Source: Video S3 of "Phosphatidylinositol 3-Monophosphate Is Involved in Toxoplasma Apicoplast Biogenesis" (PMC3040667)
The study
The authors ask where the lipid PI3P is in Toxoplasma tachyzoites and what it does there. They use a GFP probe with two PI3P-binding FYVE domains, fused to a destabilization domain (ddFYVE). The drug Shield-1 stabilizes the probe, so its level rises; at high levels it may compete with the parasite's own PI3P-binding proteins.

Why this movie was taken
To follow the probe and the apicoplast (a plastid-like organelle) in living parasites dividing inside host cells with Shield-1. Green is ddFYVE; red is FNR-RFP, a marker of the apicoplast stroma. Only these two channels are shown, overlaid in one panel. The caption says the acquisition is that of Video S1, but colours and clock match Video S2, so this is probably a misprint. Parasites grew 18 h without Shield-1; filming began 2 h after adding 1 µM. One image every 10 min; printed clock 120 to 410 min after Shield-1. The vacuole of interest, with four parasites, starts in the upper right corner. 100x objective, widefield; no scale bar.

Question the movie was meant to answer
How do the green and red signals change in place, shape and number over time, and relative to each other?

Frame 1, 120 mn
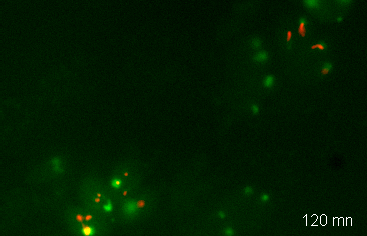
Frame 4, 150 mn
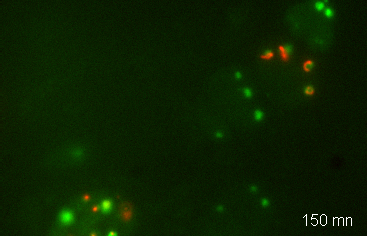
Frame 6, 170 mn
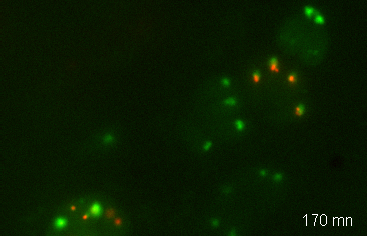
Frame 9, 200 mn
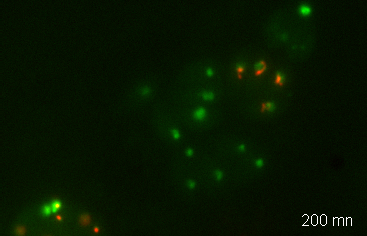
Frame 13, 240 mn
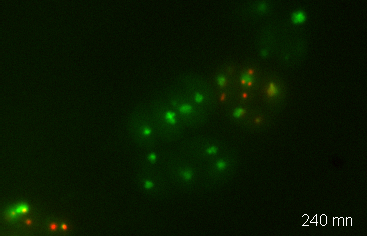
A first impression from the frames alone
A second FNR-RFP vacuole already shows split stroma beside stroma-bearing ddFYVE bodies at 120 min. Seen: at the first frame several FNR-RFP dots are paired and lie apart from bright ddFYVE bodies, at least two of which contain stroma. By about 180-200 min two of these bodies touch, still with stroma inside, and separate stromal spots remain. This resembles the vacuole of interest at 260-300 min. Inference: this is an independent example of stroma retained with PI3P membranes, reached within or before 2 h of Shield-1. The stromal loss may therefore be a very fast probe effect, a result of leaky probe before Shield-1, or a feature of this line or of normal division.

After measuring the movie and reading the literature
Plastid fragments already stray by two hours
In a second group of about four dividing Toxoplasma parasites, at least two of four PI3P-rich bodies already hold scraps of the plastid-like apicoplast two hours after the drug, and a still picture in the paper suggests that such scraps can be left behind even without the drug.

The decisive controls are missing: there is no filming from before Shield-1, no z-stack, no daughter-bud marker and no FNR-RFP parasite free of probe. What follows is one vacuole, and its cause is untested.

Toxoplasma tachyzoites build two daughters inside a mother. The apicoplast stretches into a V and splits, and leftovers go to a residual body. The authors report that with Shield-1 some stromal marker (FNR-RFP) stays with the PI3P probe and ends in the residual body. Their time-lapse figure shows one vacuole, at 190-300 min.

A second FNR-positive vacuole is already past this split in the first frame, 120 min. Phase from Video S2, the same field, shows about four mothers, each with one ddFYVE body. FNR spots are paired in three of four. FNR lies on two of four bodies, perhaps more because that frame's red is clipped. A faint red link joins one body to a neighbouring spot. From 180 min two bodies lie within about 12 px, with red, while other FNR spots stay apart.

Bleed-through is excluded: equally bright green dots elsewhere have no red. Channels align within a pixel. Red lies on a body in 22 of 25 body-frames against 2 by chance, though these are repeats of a few bodies.

Some measurements weaken the story. The two bodies go from 38 to 8.5 px in one interval while the vacuole turns, so they may not be the same pair. One joined body has only weak red. Spacing in the vacuole of interest falls to 10.8 px at 250 min and widens again, so I withdraw a matched one-hour schedule. The observation stands; that these are dividing mothers ahead of the vacuole of interest is a likely inference.

On timing, the movie alone cannot separate a fast Shield-1 effect from leaky probe, which is detectable without Shield-1, or from normal division. The paper's figures are more informative. In Figure 6A, a vacuole without Shield-1 has an unmarked FNR dot at the parasites' rear junction, with faint ddFYVE. Similar dots appear with 20 min Shield-1 in Figure 3A mock and at 60 min in Figure 2A, but not at 20 min in Figure 2A: three of four vacuoles, none chosen for this question. This argues against Shield-1 as the only cause of small scraps. It does not contradict the reported loss of whole apicoplasts, about 1% in mock cells.

Nearest result is the source paper itself; apicoplasts in residual bodies are also known after ATG18 or MyoF depletion. New here are the earlier second vacuole and the unremarked dots in controls. The test is to score residual-body FNR dots in the parental line.

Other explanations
1) Fast Shield-1 effect as the only cause. For: probe peaks at about 1 h; bright bodies here. Against: FNR dot without Shield-1 in 1 vacuole, and at 20 min. Likelihood 0.25.
2) Normal division leaves a little stroma, with no role for probe. For: checks. Against: the mock cells carry leaky probe; controls in other papers segregate apicoplasts, though scraps could be missed. Likelihood 0.3 (part of the 0.65).
3) Superposition in widefield. Against: 22 of 25 against 1.95 by chance, in one vacuole. For: no z-stack. Likelihood 0.08.
4) Bleed-through or misregistration. Against: checks. Likelihood below 0.03.
5) Some bodies already residual at 120 min. Against: phase shows bodies in mothers. For: the bottom body is cut by the edge. Likelihood 0.12.

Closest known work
Nearest: PMC3040667 (the source, opened): same phenomenon in the vacuole of interest at 240-300 min, and residual FNR at 4-24 h. Left as new: a second vacuole with stroma on bodies by 120 min, and the unremarked FNR dots at the residual body in mock and 60-min panels.
PMC5666157, ATG18 knock-down (opened, passages): apicoplast in the residual body after loss of a PI3P effector; fixed cells; controls segregate.
PMC10653800, MyoF knock-down (opened, passages): apicoplast to one daughter or the residual body; 100% of controls have it near both daughters.
PMC9624415, TgVPS15 (opened, passages): DD-GFP-2xFYVE with 30 min Shield-1; no residual-body passage returned.
PMC6355570 (opened, passages): FNR-RFP validated as an apicoplast marker; no probe.
PMC8865545, PMC2924399, PMC13639030, PMC13639046: search openings only; other causes of apicoplast missegregation.

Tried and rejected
Withdrawn from my first version: the claim that both vacuoles take about an hour between the split stage and joined bodies. The spacing measurement does not support it (10.8 px already at 250 min in the vacuole of interest, then wider). Phase-correlation drift gave implausible jumps for frames 2-4 and is not used there.
Rejected: bleed-through, misregistration, chance overlap, bodies already residual at 120 min (less sure for the bottom one). Absence of red in the left body of frame 1 is not taken at face value (clipping). Counting apicoplast-less daughters failed because the vacuole leaves the frame. Video S1 cannot test stroma.

